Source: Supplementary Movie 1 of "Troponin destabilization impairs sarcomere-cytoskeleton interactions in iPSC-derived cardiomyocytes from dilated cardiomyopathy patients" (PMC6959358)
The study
The authors differentiate human induced pluripotent stem cells (iPSCs) into cardiomyocytes with a small-molecule monolayer protocol. They compare healthy controls (wild-type troponin T), lines from patients with dilated cardiomyopathy carrying the troponin T mutation R173W, and a CRISPR/Cas9 troponin T knock-out line, and ask how troponin T affects sarcomere organisation and contractility.

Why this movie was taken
It is one of three movies cited together to compare the differentiated cultures of the three genotypes. The caption gives only the movie number and no genotype is printed in the frames. From the order in the text, this is probably the healthy control, but that is not certain. It is a single-panel transmitted-light view of a dense culture, apparently without any fluorescent marker, so grey levels show cell shape and density only. The frame interval, age of the culture, magnification and scale are not stated, and no clock or scale bar is visible.

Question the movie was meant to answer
Do the differentiated cells in this culture show any spontaneous movement, and if so, where in the field and with what timing?

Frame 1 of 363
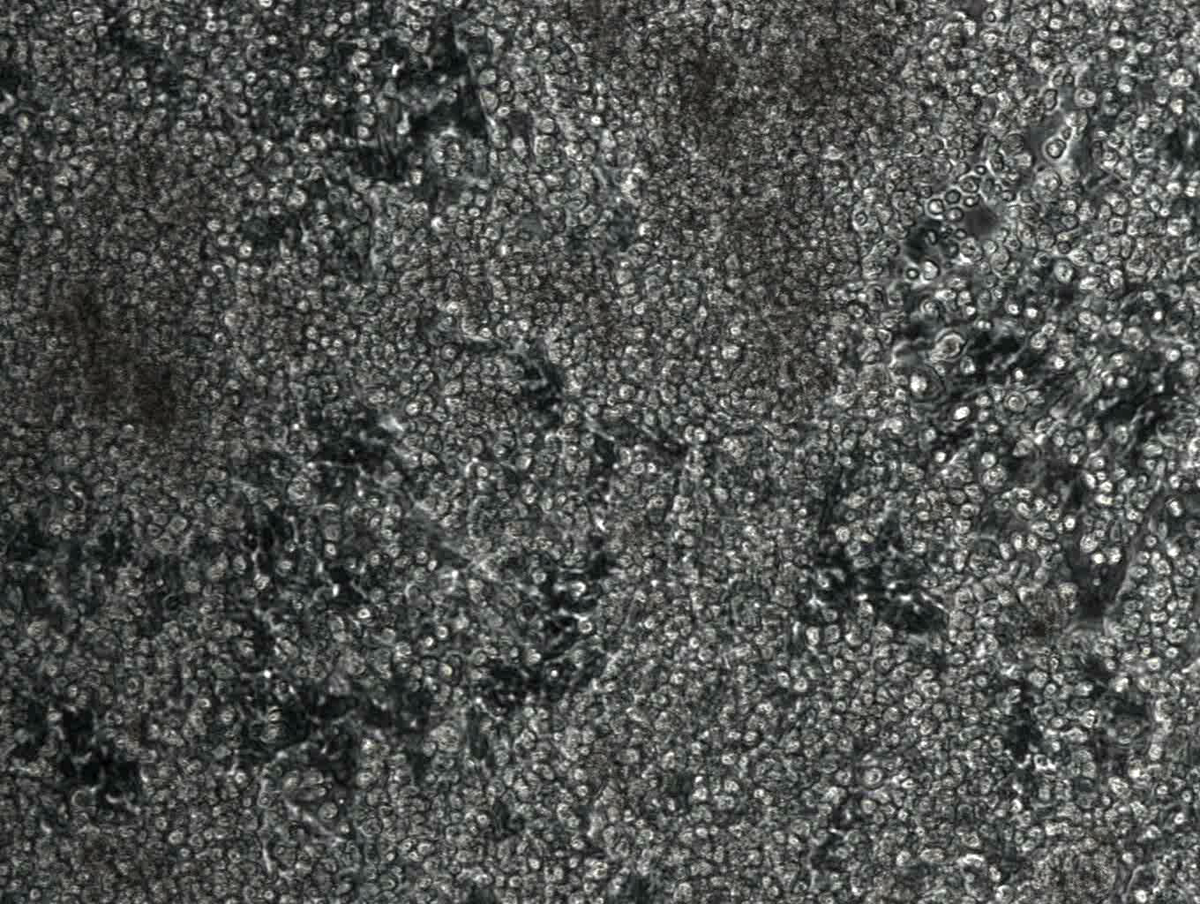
The iPSC-derived cells have grown into a dense, nearly continuous culture in which any cardiomyocytes should be able to work as a coupled sheet. In such cultures, as known from other work, pacemaker-like cells depolarise spontaneously, gap junctions pass the action potential to neighbours, and calcium entering the cytosol binds the troponin complex. Troponin T anchors that complex to tropomyosin on the thin filament, so calcium binding shifts tropomyosin and lets myosin pull on actin. Without troponin T, electrical and calcium activity could continue while the sarcomeres fail to shorten in an organised way; R173W is expected to weaken this coupling rather than abolish it. The movie therefore tests the mechanical end of the chain: whether the sheet moves, where, and how regularly.

Here the cells are packed unevenly. Small, tightly crowded cells form dense, probably multilayered areas, while looser regions hold rounded, refractile cells, some perhaps dead or loosely attached, over flatter, elongated material that may be stromal-like cells or matrix. Without a marker, cardiomyocytes cannot be told from non-myocytes, and sarcomeres are not resolved. A single frame cannot show whether the tissue is relaxed or contracted, so beating and genotype both remain open.

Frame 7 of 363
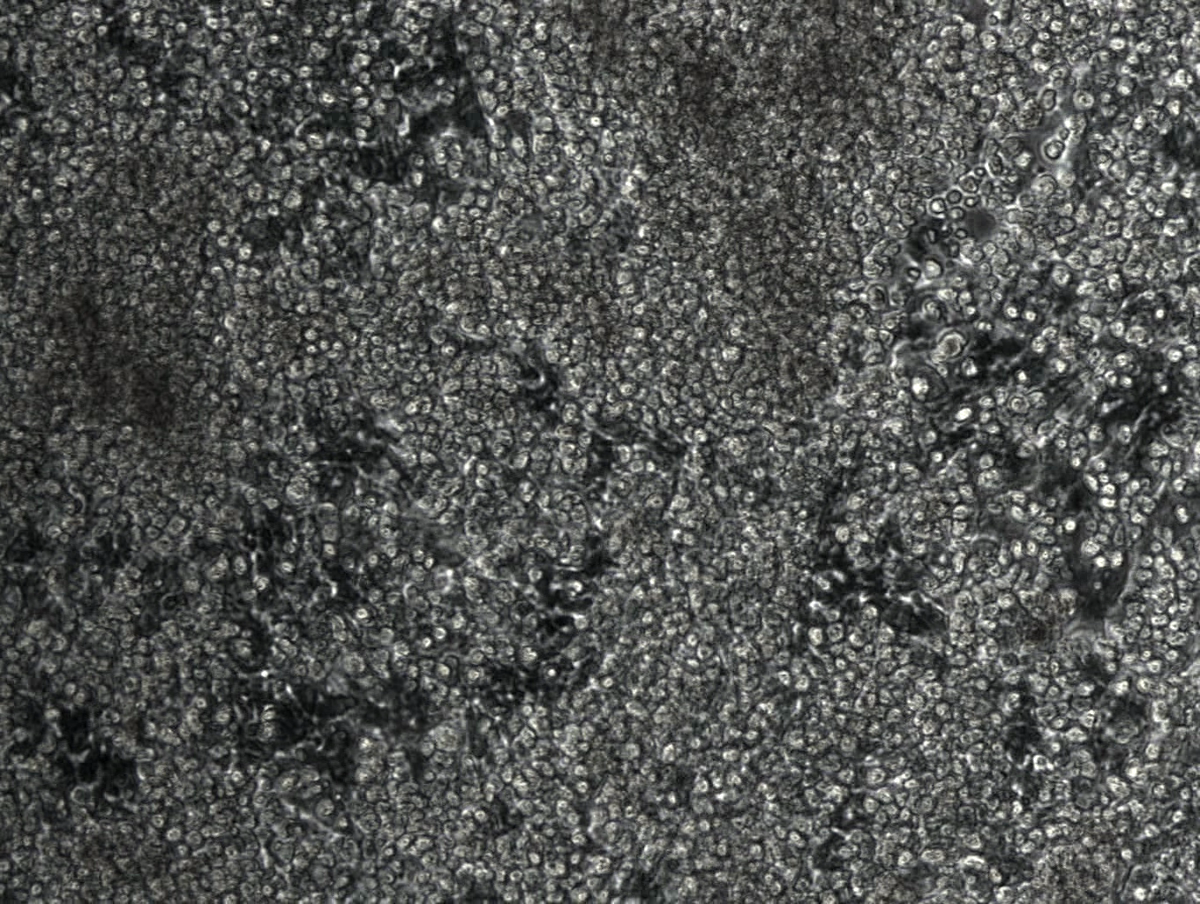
The sheet finishes recoiling from a pull that began before the movie, rests briefly, and probably starts a new contraction at frame 7. In frames 1 to 3 the cells are already displaced, by less than a tenth of a cell spacing in most places, and by frame 4 most have settled into what looks like a resting position. At frame 7 the crowded cells far from the loose region shift together by about a tenth of a cell spacing, while other crowded cells beyond the loose region's border shift a different way. The rounded cells of the loose region move least, and part of their small step may still be recoil.

Neighbouring areas move by different amounts and in different directions, which whole-dish sliding or a focus change would not produce. More likely, cardiomyocytes within the crowded sheet are shortening and pulling on their attached neighbours. The loose cells stand out to the eye, but the force need not arise there.

One return to rest and one new onset suggest a repeating beat without establishing its rhythm, and they say nothing yet about genotype.

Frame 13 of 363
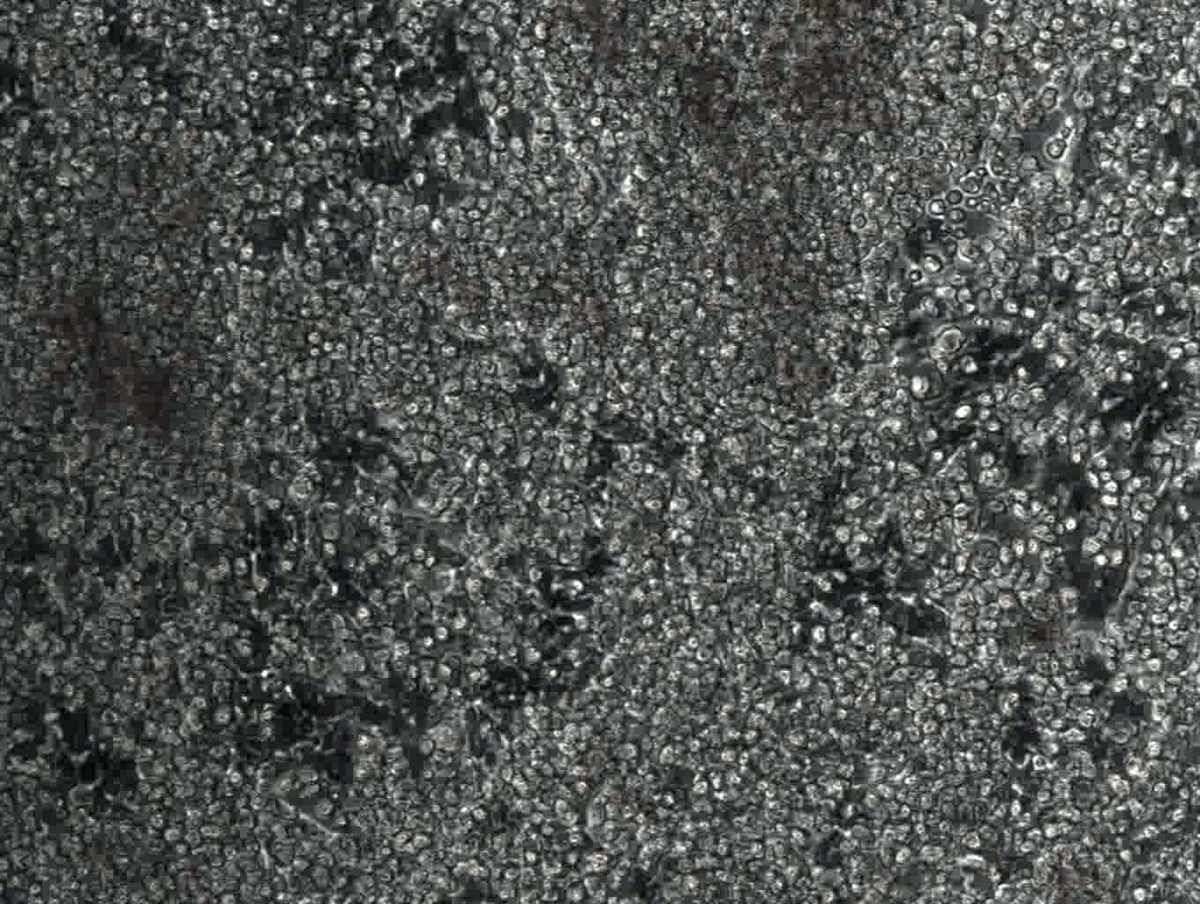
The contraction that began at frame 7 now involves the whole culture. At frame 10 the crowded cells far from the loose region are displaced most, by roughly a sixth of a cell spacing, and the tissue there and around the flat dark patch has drawn together by about 2 to 3 per cent. The patch loses its sharp round outline and bright strands beside it become clearer, as expected if the tissue holding it shortens. Just beyond it, the sparser part of the loose region is pulled apart by a similar amount.

By frame 13 the far crowded cells are already moving back, but the loose region is still being stretched and other crowded cells are starting to shift. Different parts of the sheet are therefore probably not shortening at the same moment. Quick, coordinated movement over a few frames fits calcium-triggered shortening better than crawling.

The loss of fine texture at frame 13 is partly video compression, but cell positions change as well. A full return has not been seen, so rhythm and genotype stay open.

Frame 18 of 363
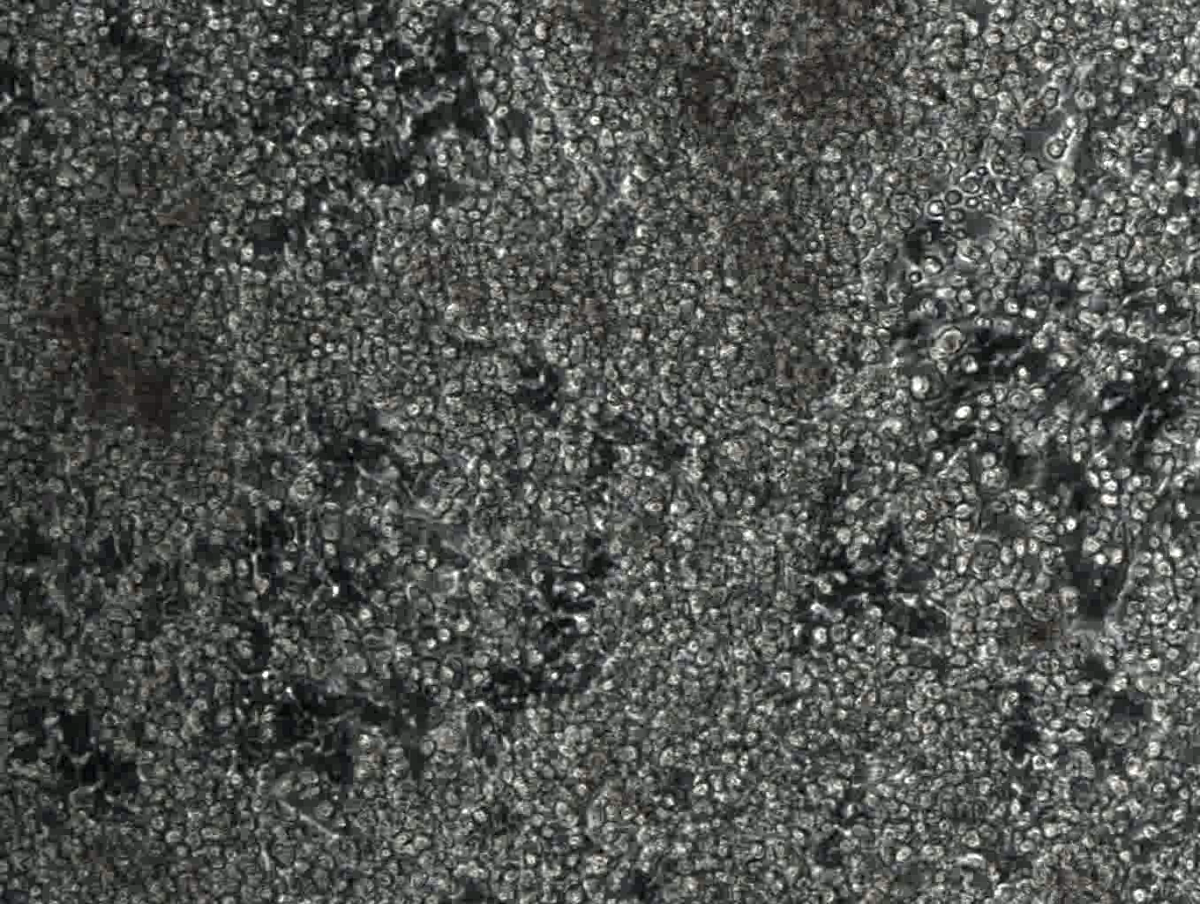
The contraction moves on to other cells; the culture is not resting. Between frames 13 and 17 the crowded cells far from the loose region return close to their starting places, while crowded cells elsewhere, beyond the central gaps, are drawn inward by about a tenth of a cell spacing. The loose region is at its most stretched, with its rounded cells still displaced and the flat dark patch still blurred.

The cells that shortened first therefore seem to be relaxing while others shorten, and the compliant loose region is held open between them. The likely reasons are a delay as excitation spreads through the sheet, or early relaxing cells being re-stretched by neighbours that are still pulling. The movie shows movement only and cannot separate these.

Frames 14 to 16 repeat the image of frame 13, so their apparent stillness is not diastole. No full cycle has been completed yet, so genotype and rhythm remain open.

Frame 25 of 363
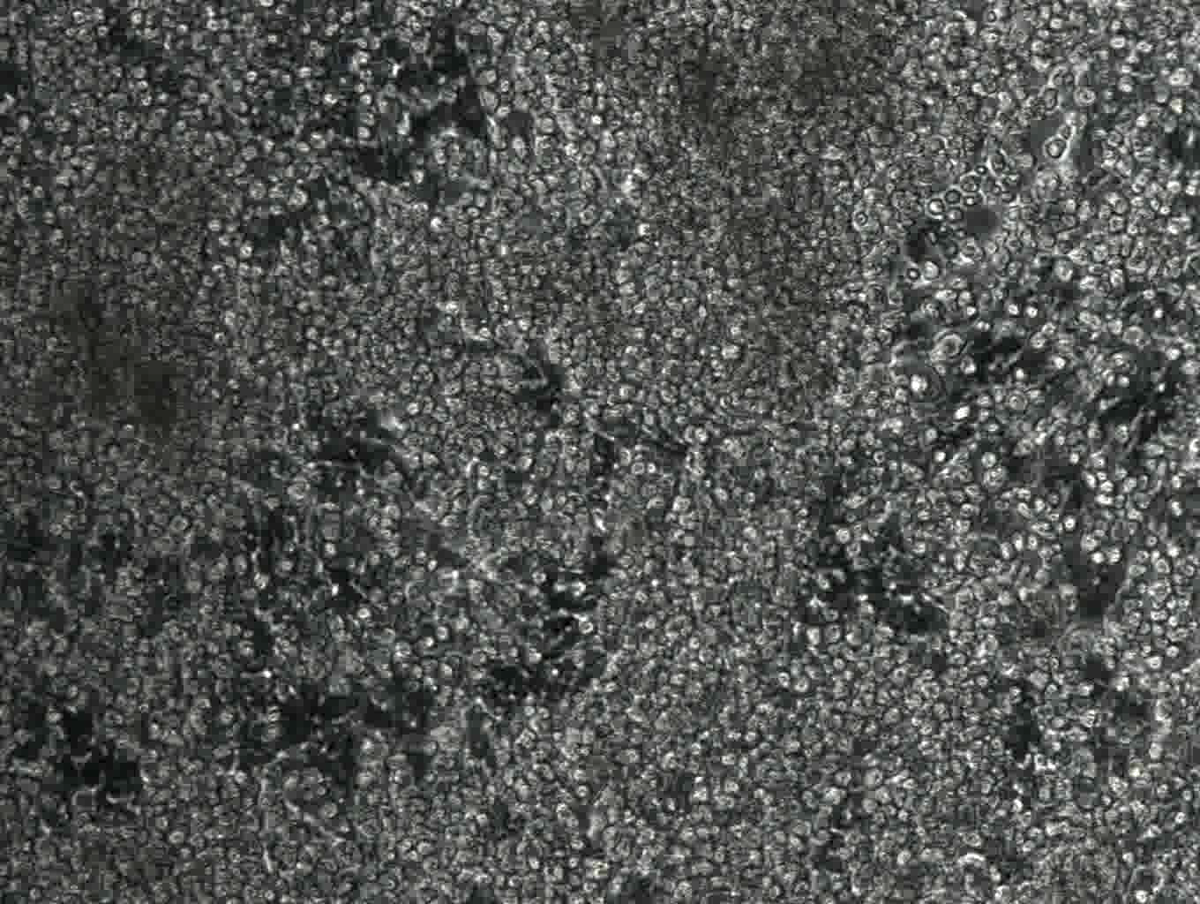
The culture relaxes, and the tissue springs back. At frame 20 crowded cells beyond the central gaps are still pulled inward and the loose region is still stretched. At frame 23 much of that stretch is lost in a single step: the rounded cells on either side of the sparse area come back together, and the crowded cells recoil too, some swinging slightly past their resting place. The flat dark patch, blurred at frame 18, is again compact and round by frame 24.

This is the return that a beat requires. Probably calcium falls, troponin-tropomyosin again restrains myosin, and the stretched attachments and matrix recoil elastically. The closure is at least as abrupt as the opening, so the loose region is probably released when the last pulling cells let go.

From frame 24 to 25 cell positions barely change, so the abrupt change in tone and texture there is video re-encoding. The sheet is not yet fully at rest. One complete cycle supports beating, but does not distinguish control from R173W.

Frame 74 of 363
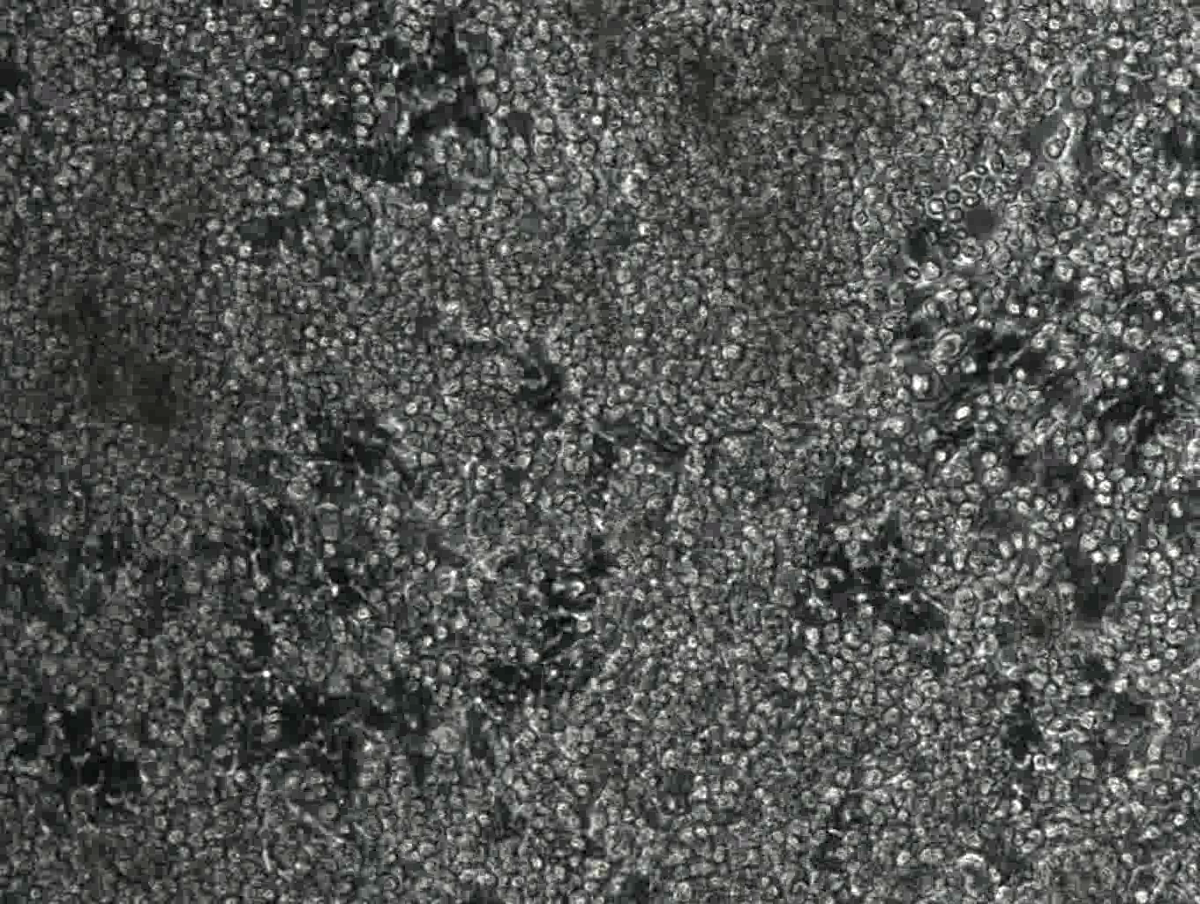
The culture contracts and relaxes as a whole, which makes spontaneous beating the best reading. After a brief rest near frame 30, a beat starts at about frames 31 to 34 and recoils by about 50. The cells rest near frame 54, and another starts at about 55 to 57. In that second beat the dark gap in the lower part of the loose region is partly open at 57, is wide from about 60 to 69, shrinks at 70 and is nearly closed at 74. The flat dark patch blurs and regains its outline over the same period. Frame 74 resembles frame 25, a matching late-recoil phase, so the tissue is elastic rather than rearranging.

The crowded cells move too. Those far from the loose region shift first, by about a sixth of a cell spacing, and tissue there and around the patch draws together by 1.5 to 3 per cent while the gap is stretched. Probably calcium-activated sarcomeres shorten in these areas and stretch the weaker region between them; towing of some cells by others cannot be excluded.

Onsets at about 7, 31 and 55 are roughly 24 frames apart. Repeated shortening supports coupled thin filaments and argues against the troponin T knock-out, but cannot separate control from R173W.

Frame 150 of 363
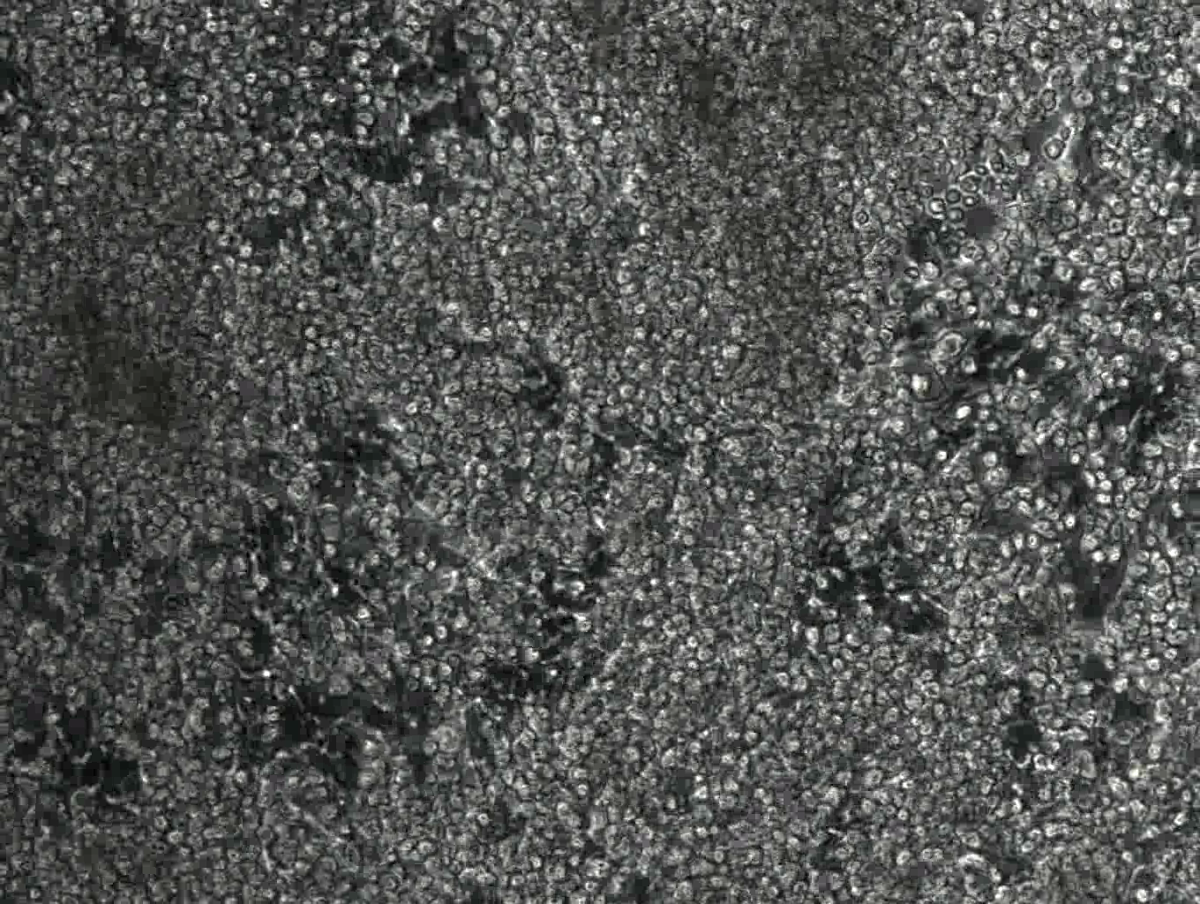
The culture keeps beating as a coupled sheet, with no visible fatigue or remodelling. Three more beats begin at about frames 78, 105 and 131. In the last, the flat dark patch is round at frames 127 to 130, blurs from 133 and is round again by 147 to 150, while the gap below it opens and closes. Neighbouring bright cells end almost at their frame 74 places, so the movement is elastic recoil, not migration or accumulated damage.

The crowded areas take part in each beat. The cells far from the loose region move first; other crowded cells, beyond the central gaps and at the far side of the loose region, reach their strongest shortening several frames later, when the first group is already relaxing. The gap stays open until this second group lets go.

Beats here are about 23 to 27 frames apart, suggesting a nearly regular pacemaker; without a frame interval this gives no rate in beats per minute. Each beat probably reflects calcium release, thin-filament activation and calcium reuptake. Repeated shortening still argues against the knock-out but does not separate control from R173W.

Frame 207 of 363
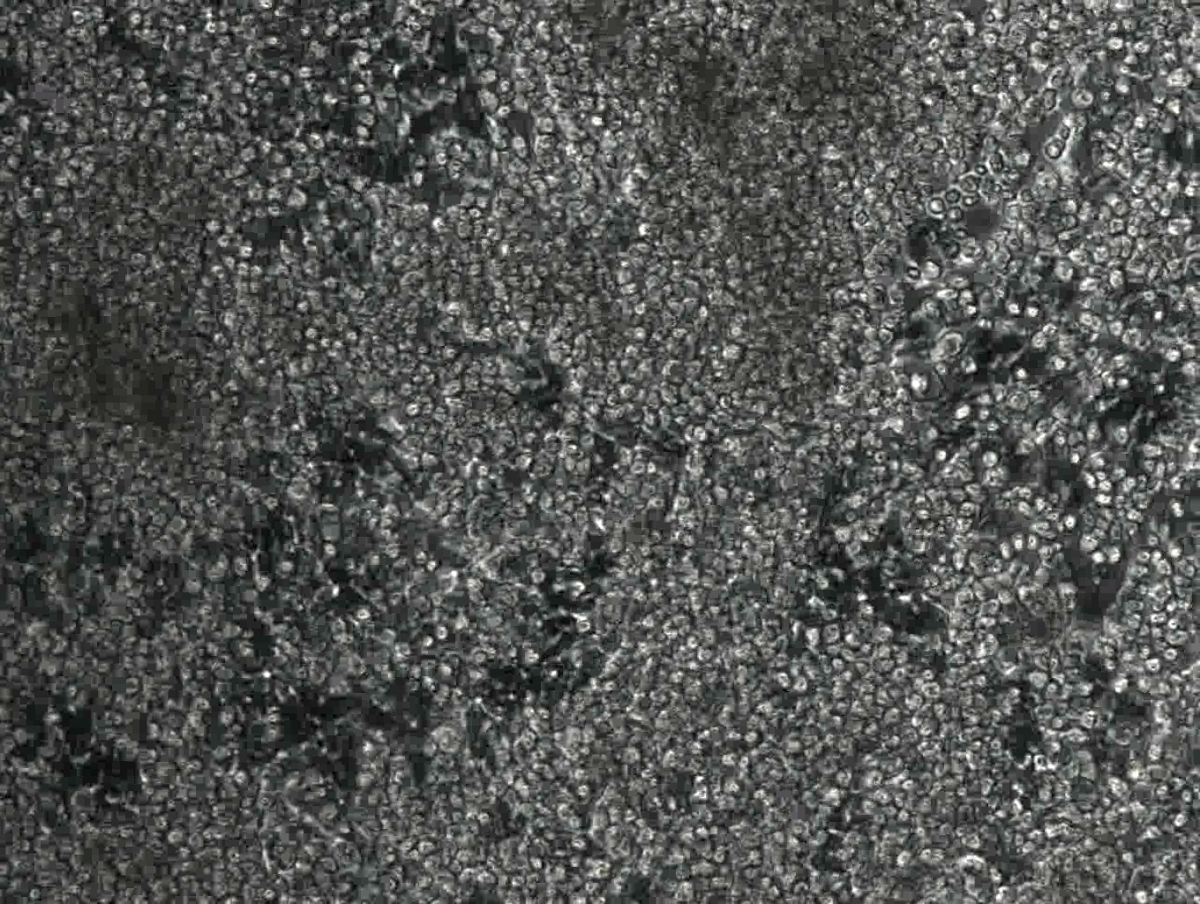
The culture is still beating by the same mechanism, with no visible fatigue or remodelling, but it waits longer before one beat. The cells are at rest from about frame 153 to at least 157, and the next contraction is under way at 163, about 30 frames after the one before. Another follows at about 188 to 190. In that beat the gap below the large rounded cell opens from 190, is widest around 196 to 200, and closes abruptly between about 203 and 206. The flat dark patch blurs and turns round again with it, and bright cells nearby end almost where they were at frame 150.

The gap does not open faster than it closes. It opens over about 9 frames and closes over about 6, because it starts to open when the first crowded areas shorten and closes when the later ones release. Its course therefore reflects the sequence of contraction across the sheet, and is a poor measure of calcium reuptake or cross-bridge detachment in any one cell.

The long interval probably means that the pacemaker fired late once, although one stored image in this pause is a repeat. Control versus R173W remains unresolved.

